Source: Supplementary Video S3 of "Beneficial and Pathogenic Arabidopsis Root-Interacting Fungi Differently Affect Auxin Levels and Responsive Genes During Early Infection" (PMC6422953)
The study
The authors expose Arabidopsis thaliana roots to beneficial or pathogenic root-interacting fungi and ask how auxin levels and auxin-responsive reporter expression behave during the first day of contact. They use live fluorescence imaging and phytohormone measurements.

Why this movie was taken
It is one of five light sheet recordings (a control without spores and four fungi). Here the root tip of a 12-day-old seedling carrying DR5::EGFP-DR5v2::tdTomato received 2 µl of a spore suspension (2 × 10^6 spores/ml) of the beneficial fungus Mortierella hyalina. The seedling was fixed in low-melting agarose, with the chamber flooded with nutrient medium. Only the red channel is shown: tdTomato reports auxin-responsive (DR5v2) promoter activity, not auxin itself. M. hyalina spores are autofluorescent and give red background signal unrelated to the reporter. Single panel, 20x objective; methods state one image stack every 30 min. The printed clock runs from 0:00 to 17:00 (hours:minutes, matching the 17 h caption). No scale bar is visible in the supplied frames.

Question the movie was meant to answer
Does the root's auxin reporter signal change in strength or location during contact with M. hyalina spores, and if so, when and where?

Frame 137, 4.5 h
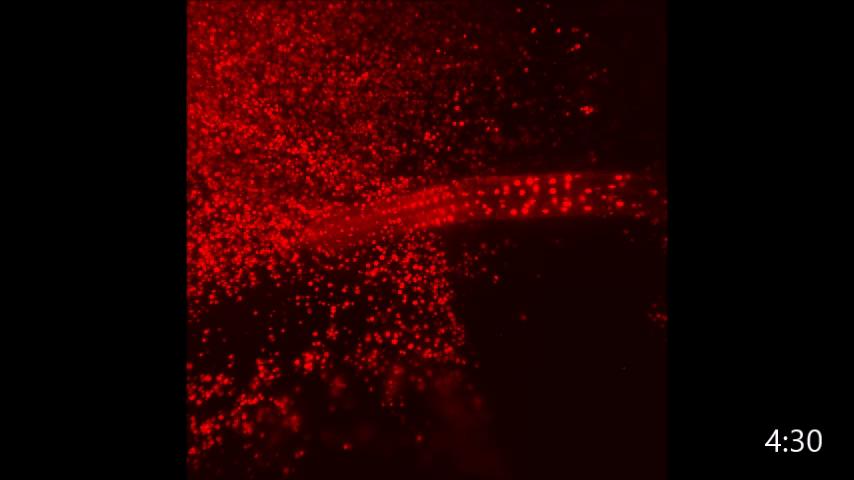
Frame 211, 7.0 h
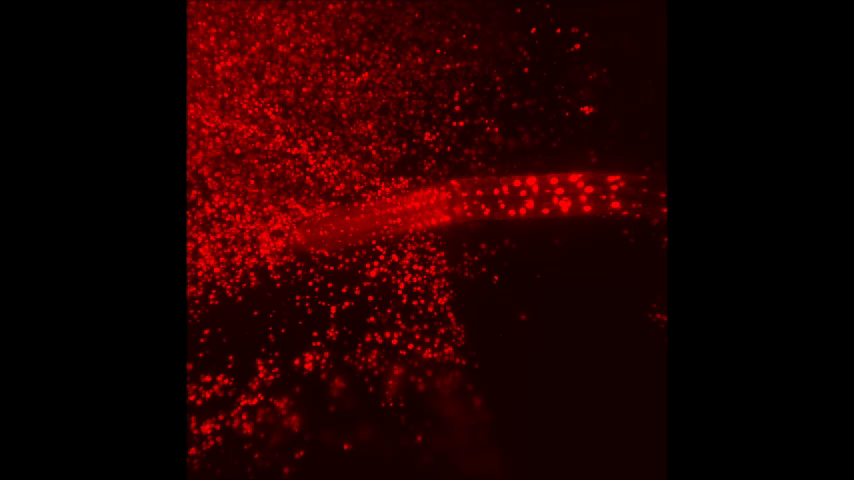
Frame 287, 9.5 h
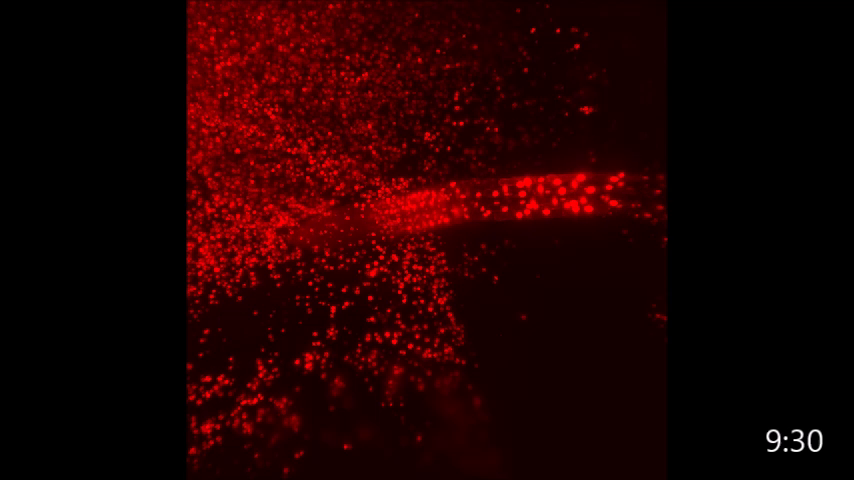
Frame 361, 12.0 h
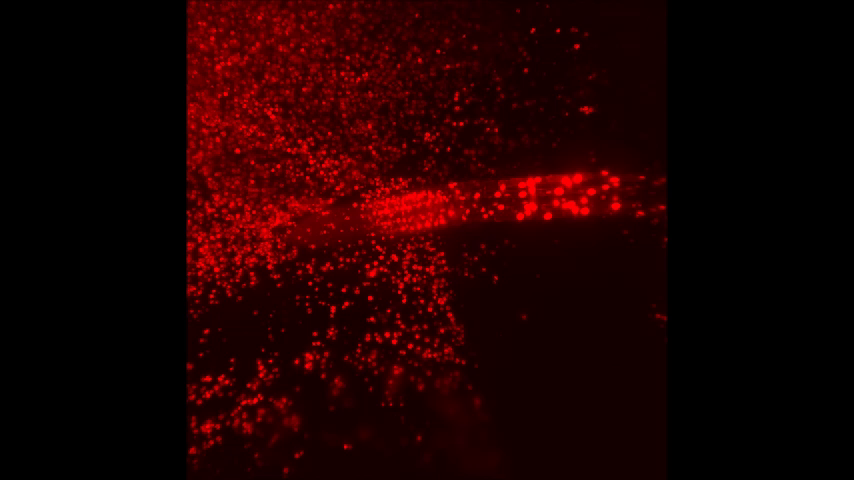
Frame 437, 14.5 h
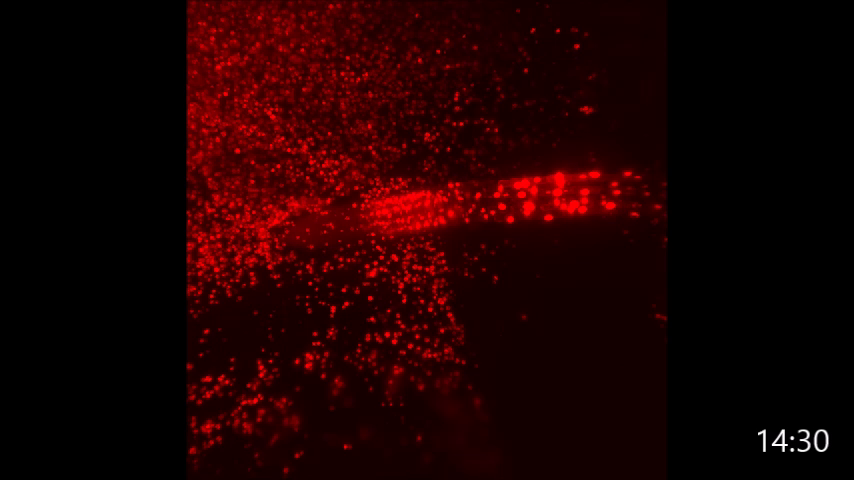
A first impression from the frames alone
Abrupt one-step loss of distal reporter with small tip recoil, then no recovery. Seen: between clock 7:30 and 8:00-8:30 the striated glow of the distal files falls to a smooth dim haze, the tip shortens slightly, and the region stays dim to 17:00. Spores alongside neither jump nor fade abruptly. Established: tdTomato is long-lived, so promoter shutdown alone should fade slowly. Inference: sudden membrane failure and turgor loss in distal cells would explain the signal loss and recoil together, so a drop in the auxin reporter here probably reports cell death rather than lower auxin response. The background mentions no such event for a beneficial fungus. A tilt out of the imaged depth remains possible.

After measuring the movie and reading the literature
Root tip probably dies abruptly beneath beneficial spores
In the one root filmed, about eight hours after it met spores of a supposedly helpful fungus, a block of its tip lost its red auxin-reporter glow within 30 minutes, pulled back slightly and never recovered, which looks more like sudden cell death than a hormone signal being turned down.

Two limits come first. Only one M. hyalina root was filmed, and the decisive tests (viability dye, constitutive nuclear marker, z-stack) cannot be run on this file. Death is therefore an inference.

The event itself is real. Between 7:30 and 8:00, one time step, a distal strip about 65 px long fell by 17.8% of displayed intensity, far outside its other steps, and by up to 27% at its shootward end. Loss was simultaneous across the block and stopped at a sharp boundary, beyond which the nearest crowded nuclei brightened until 17 h. Distal patches jumped 2.5-3.6 px shootward in that step, against at most 0.85 px in 24 other steps, while flanking spores barely moved. Three details go against the simplest account. The extreme tip faded over about three hours, much of the file texture had gone hours before, and no recoil was detected at the shootward end of the block, while rows further up shifted about 1 px sideways.

Bleaching, rescaling, splicing and stage drift do not explain it. A tilt is not excluded, but the motion was not rigid, spores over the block kept their contrast and the boundary lasted nine hours. Promoter shutdown cannot clear a stable fluorescent protein in half an hour (established knowledge). Sudden death of the distal cells explains loss, boundary and recoil together, and I give it about 0.7. In the companion movies both pathogen roots lose their signal within a few steps; the control and P. indica roots have no tip step worse than -7.7%. The authors report tissue destruction with the pathogens. Elsewhere, abrupt leakage of nuclear fluorescent protein marks dying root cap cells, although there the protein stays in the corpse, so dimming needs a further step.

The paper partly contains the finding. Figure 3A shows the dark distal zone, and Figure 3B plots the tip falling from about 87% to 68% between roughly 8 and 10 h. The text calls this decline similar to the control's and favours jasmonate, reserving cell death for the pathogens. In the movies the control has no such step.

The cause is untested. Spores were placed at the tip inside agarose, and hypoxia, obstruction, handling or light could have acted. Later work calls M. hyalina non-pathogenic, though excess of its volatile inhibits growth. What is new is small: a probable case, in one root, of a known kind, in which an auxin reporter went dark because cells probably died. A viability marker, and a check of whether the jasmonate rise follows tip wounding, are the next steps.

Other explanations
1) Tilt or depth change (about 0.15). For: rows at x 400-480 shift 0.75-1.15 px sideways in the same step, outside their range in 24 other steps. Against: the motion is not rigid, the overlying spores keep contrast (they may lie at another depth, so this is weak), the cut-off is sharp and lasts 9 h. Not excluded without stacks.
2) Reduced auxin response or jasmonate repression, the paper's reading (about 0.08 for the step). For: JA about 8-fold up with M. hyalina, and JA lowers the reporter. Against: about 20% in 24 h at 10 uM JA, versus 30 min with recoil. It could explain part of the slow decline.
3) Bleaching or display scaling (about 0.03). Against: spores and surviving nuclei do not step.
4) Splice or codec artefact (about 0.01). Against: regional, on a time-point boundary, and Figure 3B falls at the same time.
Remaining probability: mechanical jerk without death, or other.
Rival causes of death: mounting, hypoxia in the spore mass, obstruction, light. The single control and single P. indica root under the stated common protocol show no such step, but n = 1 each. Slowing of tip advance is not fungus-specific: the control slows too.

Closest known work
Nearest: PMC6422953 (source, opened). Same: plots this tip decline and attributes reporter loss to toxicity and cell death for A. brassicicola and V. dahliae. Left as new: for M. hyalina, one root shows an abrupt bounded loss with recoil, where the paper describes a control-like decline.
PMC7615778 (opened, passages): abrupt loss of nuclear NLS-GFP as a reference point of death in Arabidopsis root cap cells, with NLS-tdTomato also released. Differs: single cells, developmental, no fungus, protein retained in the corpse.
PMC11556792 (opened, passages): root cap death and corpse clearance limit the beneficial fungus Serendipita indica. Differs: programmed death of cap cells, not block loss in a tip.
PMC9392766 (opened, passages): excess of the M. hyalina volatile TMTM inhibits Arabidopsis growth. Differs: growth assays, no tip death.
PMC10671455 (opened, passages): calls M. hyalina non-pathogenic; no JA rise at 10 days. Speaks against general harm.
PMC12187931 (search listing only, not opened): wound responses after laser ablation in roots; a lead only.

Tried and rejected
Codec or splice origin: rejected. Global bleaching or rescaling: rejected. Stage drift: rejected, far spores move 0.05 px. First tip tracker jumped between features and was replaced. A first pathogen-tip threshold caught the clock and image edge and was redone. Some early registration patches over 2-7.5 h gave implausible values and were not used. Percentage steps in the pathogen movies after signal reached zero are meaningless and are not counted. Outline-width test not informative. Wound-induced auxin rise in the surviving rows: not supported; slopes rose only nearest the boundary (2.4 to 5.7 per h) and fell further away (5.6 to 2.3 and 5.1 to 0.5), and tissue moves through fixed boxes. Micrometre scale not used: panel size and figure scale bar did not reconcile.

